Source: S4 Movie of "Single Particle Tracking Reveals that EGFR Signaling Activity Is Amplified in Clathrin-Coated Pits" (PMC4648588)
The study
The authors track single epidermal growth factor receptors (EGFR) at the plasma membrane of living, serum-starved MCF-7 cells, and relate receptor mobility and aggregation to ligand binding and signalling activity.

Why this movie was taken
It images receptor and ligand together. Cells express EGFR with an extracellular SNAP-tag, labelled with the dye Cy3 (left panel, grey). They were stimulated for 10 min with 16 nM EGF carrying Alexa488 (middle panel, grey). The right panel is the colour overlay; receptor in red and ligand in green is inferred, not stated for this movie. Dual-colour TIRF at 37 °C shows only the basal membrane; excitation alternates between the two channels. A spot may be one molecule or several moving together. About 15 frames per second per channel; the printed clock runs from 0.0 to 10.0 s and counts recording time, not time since EGF addition. Alexa488 bleaches faster than Cy3, so loss of signal can be photobleaching. Scale bar 5 µm.

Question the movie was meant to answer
Where is labelled EGF relative to labelled EGFR at the basal membrane, and how do the spots in each channel move?

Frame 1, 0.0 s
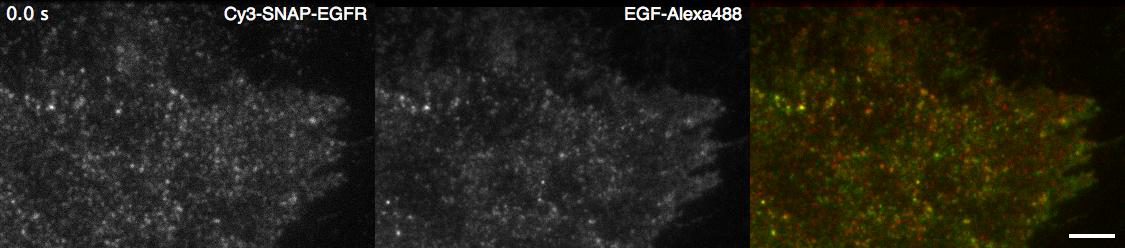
EGFR in this MCF-7 cell spans the plasma membrane, with its SNAP-tagged outer domain carrying Cy3 and its kinase facing the cytoplasm. From other work, EGF binding stabilises receptor dimers, the kinases phosphorylate each other's tails, and adaptors such as Grb2 dock there to start signalling and to recruit receptors into clathrin-coated pits. Dimers, larger clusters and pit-trapped receptors should diffuse more slowly than free receptors, so mobility can report receptor state. Here receptor and ligand are followed together to ask where they coincide and whether they move together.

After 10 min in EGF, the receptor is spread as dense puncta over the basal membrane, out to the pointed protrusions at the cell edge. EGF also lies in puncta across this surface, so ligand has reached the membrane facing the glass. The overlap is partial but far above chance: a little over half of the detectable EGF spots sit on a receptor spot, against about one in twenty by chance, while only about a third of receptor spots carry visible EGF. The brightest shared spots include a group near the upper margin of the brightly labelled zone, beyond which dimmer receptor-bearing membrane continues. They are probably clustered complexes, in pits or in endosomes close to the membrane. Receptor-only spots may be unliganded or hold bleached EGF; EGF-only spots may sit on untagged or unlabelled EGFR, or on the glass. Mobility cannot be judged from one frame.

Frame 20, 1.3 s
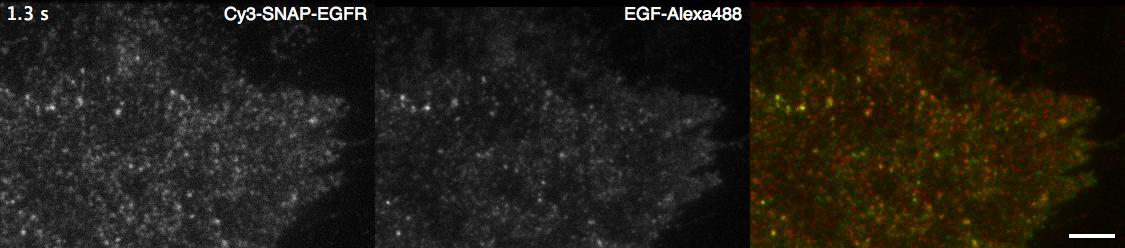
The brightest receptor–ligand complexes are held nearly in place. Near the cell's upper margin, several puncta carry both EGFR and EGF and stay put for 1.3 s, with the two signals still together. Bright EGF spots farther inside the cell also stay within about 0.1 µm. A receptor diffusing freely at 0.1 µm²/s, a plausible value for EGFR, would typically wander about 0.7 µm in that time. The shared spots are therefore probably large clusters or complexes trapped in clathrin-coated pits, though without a coat marker the two cannot be told apart. EGF spots lacking receptor signal could also be stuck to the glass. Between these anchors, the fainter receptor puncta change pattern from frame to frame, consistent with more mobile EGFR, but they are too crowded to follow by eye.

EGF signal falls across the whole membrane while receptor signal largely holds. Such a fast, uniform loss fits Alexa488 bleaching better than ligand release or uptake, so receptor-only spots become harder to read as unliganded.

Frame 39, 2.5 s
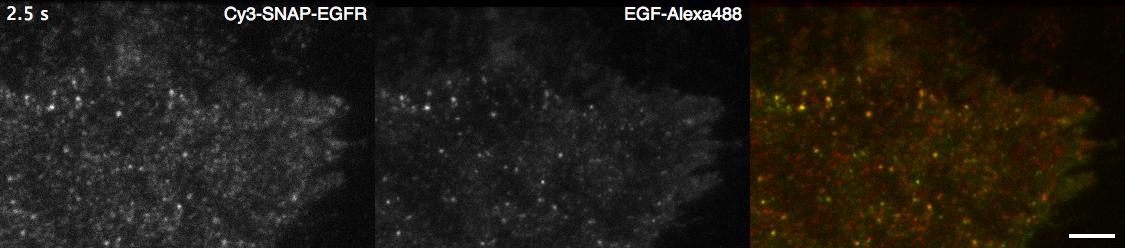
The ligand-bearing complexes at the basal membrane now separate more clearly into a lasting, confined population and a faint, changing one. About three quarters of detectable EGF spots sit on a receptor spot, against under a tenth by chance. Of receptor spots that carried EGF at the start, about 85% are still occupied at the same place 2 s later, while only about half of the receptor-only spots are. EGFR with visible ligand is thus held more firmly, as in other work where EGF-bound EGFR was more confined than total EGFR, through oligomers and clathrin (PMC10170156). The study's companion movie of EGFR and clathrin supports trapping in coated pits: about three quarters of its brightest lasting EGFR spots lie on clathrin, against under a tenth by chance. This cell has no coat marker, so pits remain probable, and adhesion to the glass is possible for a few EGF-rich spots.

Diffuse EGF has lost about a quarter of its signal, while most fixed EGF spots have kept nearly all of theirs. Bleaching explains the fading haze, and a complex holding several labelled ligands stays visible longer than a lone one. That the spots hardly dim suggests they also lie in weaker light slightly deeper, or gain fresh ligand-bound receptor. Their growing prominence is not by itself evidence of new clustering.

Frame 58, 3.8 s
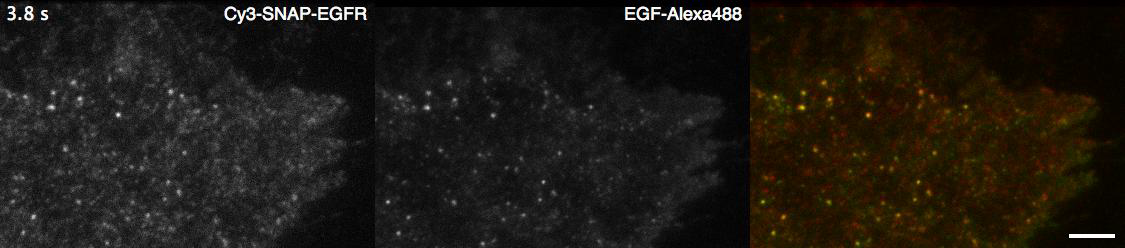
One receptor–ligand complex leaves its resting place deeper in the cell while most others stay confined. Until about 2.6 s it sits still and carries both EGFR and EGF. It then moves about 0.7 µm in 0.3 s, and both labels drop to roughly a quarter or less by about 3.1 s. EGF stays faintly detectable, so the path can be followed until both labels recover between 3.3 and 3.8 s, by when the complex lies about 1.6 µm from its start. Bleaching cannot reverse, so this is probably one carrier that dipped away from the glass and came back within the evanescent field. Such movement in depth fits an endosome or vesicle better than a cluster fixed in the flat membrane, although a membrane cluster that briefly blurred is not excluded.

A second complex, on the side of the cell away from the protrusions, also moves with both labels, creeping about 0.7 µm during this interval. Ligand-bearing EGFR therefore has a mobile minority besides the trapped majority. The group near the upper margin and a close pair farther inside keep their positions and both signals; over the 3.8 s recorded so far, free diffusion at 0.1 µm²/s would typically carry a receptor about 1.2 µm, so trapping remains probable.

EGF haze fades further, still best explained by bleaching.

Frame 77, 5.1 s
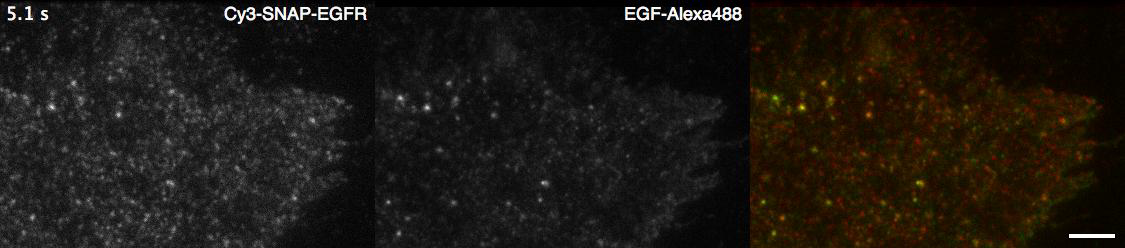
The travelling receptor–ligand complex keeps moving with both labels, covering another 1.2 µm or so in 1.3 s. It goes away from the pointed protrusions and ends about 0.3 µm from a stationary EGF-rich spot that also carries some EGFR. It has now gone about 2.7 µm from its resting place in 2.5 s, at roughly 1 µm/s along its path. EGFR and EGF moving together this far is good evidence that this ligand rides on, or in the same carrier as, tagged receptor.

Between 3.8 and 4.2 s both signals rise two- to threefold, then dim. Bleaching cannot brighten them, so the complex probably moved closer to the glass within the evanescent field or briefly gathered more labelled molecules. Its steps in this stretch keep nearly one heading, with a pause near 4.8 s. From other work, dynein moves early endosomes inward in bursts linked by pauses (PMC3167862), so an endosome carried by a motor just beneath the membrane is the likeliest reading. Free diffusion at 0.1 µm²/s would typically give only about 1 µm in 2.5 s; a fast run along the membrane is less likely but not excluded. The two spots are still just separable, so fusion is not shown.

The puncta near the upper margin stay largely confined. Bright, shared signal therefore does not always mean trapping.

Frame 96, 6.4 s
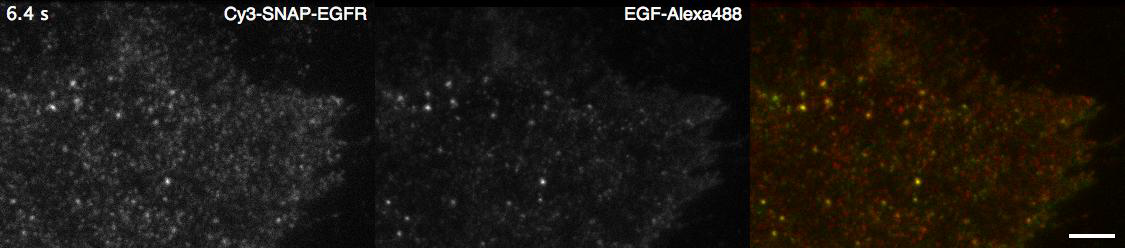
The travelling receptor–ligand complex has changed from directed movement to confinement. Within about 0.2 s it can no longer be resolved from the EGF-rich spot it was approaching, and the joint spot then stays within roughly 0.3 µm while keeping both EGFR and EGF. From about 5.9 to 6.4 s both labels become steadily sharper and brighter at its peak, but their total light is about that of the two spots together before the meeting. The two have therefore probably drawn closer together, without many new molecules arriving. Overlap below the optical limit does not prove fusion. An endosome docking or fusing with another, or a membrane cluster caught in the same pit, would all look like this.

Nearer the upper group, a second complex carrying both labels appears between about 5.3 and 5.8 s. It is first seen as a weak EGF spot about 0.4 µm to one side, then shifts to its new site as EGFR and EGF brighten together, and stays put. Joint brightening during a short approach suggests that receptor already bound to ligand arrived, more probably from just beneath the membrane than by new binding on the spot. The upper-margin complexes remain largely confined.

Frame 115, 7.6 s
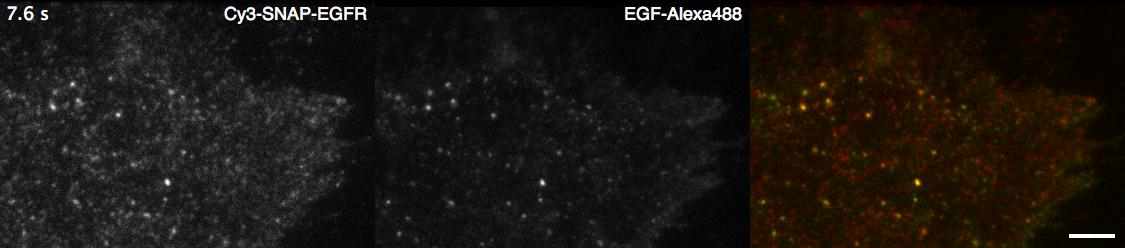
The receptor–ligand complex that arrived near 5.6 s now leaves after holding its site for a little over a second. From about 7.0 s its EGFR and EGF dim together while it glides roughly 0.9 µm, back toward the side it came from. By 7.6 s both labels are down to about a third, though still faintly visible. Moving and fading together is not easily explained by bleaching. It fits a vesicle or endosome that visited the membrane and is withdrawing from the glass; a cluster dispersing along the membrane is possible, and without a coat marker uptake is not shown.

Another fixed receptor spot, about 5 µm from the joint spot on the side away from the upper group, gains EGF. Its EGFR rises about one and a half times while its EGF rises severalfold from almost nothing. A simple approach to the glass should raise both alike, so ligand was probably added, either on incoming EGFR or by binding from solution.

On the protrusion side of the departing complex, a fixed site that carried both labels early on and then dimmed brightens again by 6.9 s. As it had never vanished, this is probably a lasting structure changing height or content, not a new arrival. The joint spot grows sharper and stays confined, and the main upper-margin complexes hold, though one shifts about 0.3 µm with both labels together.

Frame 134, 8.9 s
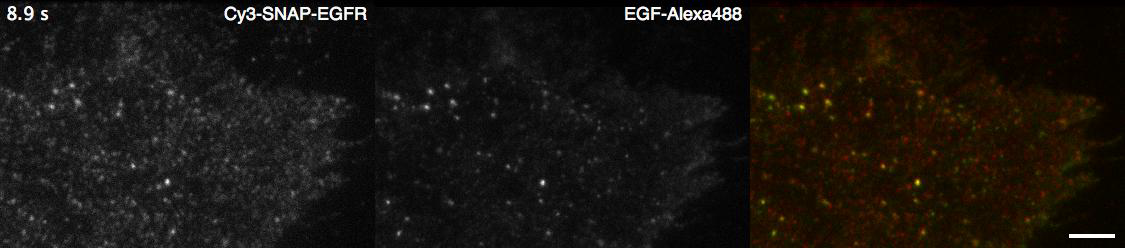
A receptor-rich spot builds up at a fixed site about 1.2 µm from a shared complex just below the upper-margin group. This site already held weak EGF. Its receptor signal rises steadily from about 8.4 s and keeps rising at 8.9 s, while its EGF hardly changes. The neighbouring complex loses about a third of its EGFR and a quarter of its EGF over the same time. No spot travels between the two, and the growing one does not bring EGF with it, so receptors more probably gathered there from the dim surrounding pool than split off with their ligand. Transfer of single receptors too faint to follow is not excluded.

Toward the cell centre, a fixed site carrying both labels gains further EGFR and EGF between 7.6 and 8.9 s, and so does the spot that had begun to collect EGF. Rising EGF while the dye is bleaching means that unbleached complexes arrived or moved closer to the glass.

About 4 µm from the joint spot, another double-labelled complex does the reverse. It shifts about 0.3 µm and fades in both labels between about 8.1 and 8.6 s, leaving only a weak remnant. This again suggests a carrier leaving the visible layer. The joint spot and the main upper-margin complexes remain anchored, so confinement lasts seconds for most large complexes.

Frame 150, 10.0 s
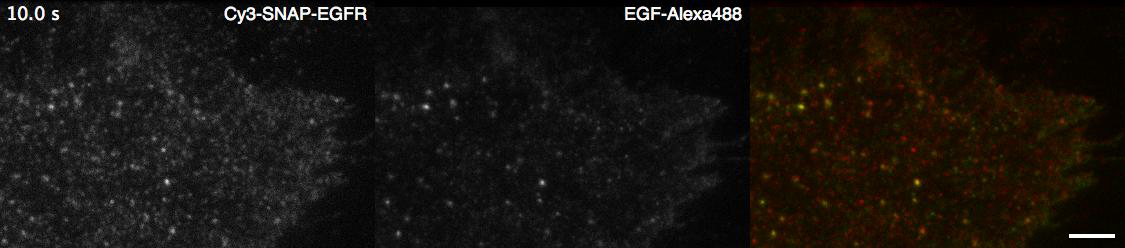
The larger receptor–ligand complexes end the recording mostly anchored. The joint spot stays at the same site, and the main upper-margin complexes still carry both EGFR and EGF, the brightest of them within about 0.1 µm and others having wandered up to about 0.4 µm. Both labels in the joint spot dim by roughly a quarter in the last second. Bleaching could contribute, as could a small move away from the glass, and nothing shows uptake or splitting.

About 3.5 µm from the joint spot, toward the upper group, a receptor spot without EGF switches on within one frame at about 9.8 s and stays through the last frames. So sudden an appearance fits a single receptor or small group stopping in place, or Cy3 coming out of a dark state. Below the upper group, the receptor-rich spot stays at its own site while its neighbour fades in both labels, so no separation is seen. Near the protrusion tips a few receptor spots stay fixed with little EGF, so being anchored does not require visible ligand.

Over ten seconds, then, EGF coincides with EGFR mainly in bright, confined complexes, probably clusters, pits or nearby endosomes, with occasional transport, appearance and loss. Bleached ligand, untagged receptors and crowding prevent reading the dim receptor population as free or unliganded.

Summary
EGFR spans the plasma membrane. From other work, EGF stabilises receptor dimers whose kinases phosphorylate each other's tails, recruiting adaptors and promoting entry into coated pits. Ten minutes after EGF addition, this MCF-7 cell carries receptor and ligand puncta across its basal membrane (0.0 s), with partial overlap far above chance. By 2.5 s, bright complexes carrying both labels stand out against a faint, changing population. Most of them hold their site to 10.0 s, so they are probably clusters, pits or nearby endosomes.

A few behave differently. One complex rests until 2.6 s, then travels about 2.7 µm with both labels by 5.1 s, dimming and recovering on the way. It merges optically with an EGF-rich spot and stays there to 10.0 s. Another arrives at 5.3–5.8 s, pauses for a little over a second, then glides off while fading from 7.0 s. A third fades in both labels at 8.1–8.6 s. Diffuse EGF signal falls by about 60% over the recording, mainly through Alexa488 bleaching; in the companion movie, where the same dye is attached covalently to EGFR, it also fades, though by less (about 30–45%). Some ligand release or uptake is therefore not excluded.

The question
The movie answers it largely for the bright spots. EGF lies across the same basal membrane as EGFR. At 2.5 s about three quarters of detectable EGF spots sit on a receptor spot, while only about a quarter of receptor spots carry visible EGF. Receptor spots with EGF stay in place more often over 2 s (about 85%) than those without (about half). Most long-lasting shared spots shift less than 0.3 µm. The complex that moves with both labels for 2.5 s is better evidence of association than overlap in one frame.

The dim spots remain unresolved. They change pattern, consistent with mobile receptors, but are too crowded to follow. Bleached EGF, untagged receptors and ligand on the glass mean single-label spots cannot be read as unliganded receptor or receptor-free ligand.

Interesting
1. A moving complex becomes confined beside an EGF-rich spot (5.1–7.6 s), and the joint spot holds about as much total signal as the two did before. This could be endosome docking or fusion, or capture of a membrane cluster in a pit. The dip and recovery of both labels during the run, and its speed of roughly 1 µm/s, favour an endosome. The switch to confinement is fairly certain; the mechanism is not. Imaging clathrin or Rab5 in a third channel, with and without nocodazole, would help separate these.

2. One complex arrives, pauses at the membrane and leaves with both labels (5.3–7.6 s). Carriers may visit the membrane and withdraw. I am fairly sure that it is one complex, less so that it moves in depth. Combined TIRF and widefield imaging would show depth, and acid-washing surface EGF or a pH-sensitive tag would help identify internalised complexes.

3. Fixed EGF spots fade much less than the EGF haze around them (about a fifth to a quarter against about 60%), and one fixed receptor spot gains EGF severalfold (6.4–8.9 s). Trapping sites may keep collecting ligand-bound receptor, or lie deeper where the light is weaker. Confidence is moderate for the difference and low for the cause. Bleaching one site and watching its recovery would test it.

4. Bright shared complexes are few near the protrusions, where some receptor spots are fixed but carry little EGF. Protrusions may have fewer sites that gather ligand-bound receptor. Confidence is low from one cell, since adhesion and membrane height also affect brightness. Mapping receptor, clathrin and a membrane dye across many cells would test it.

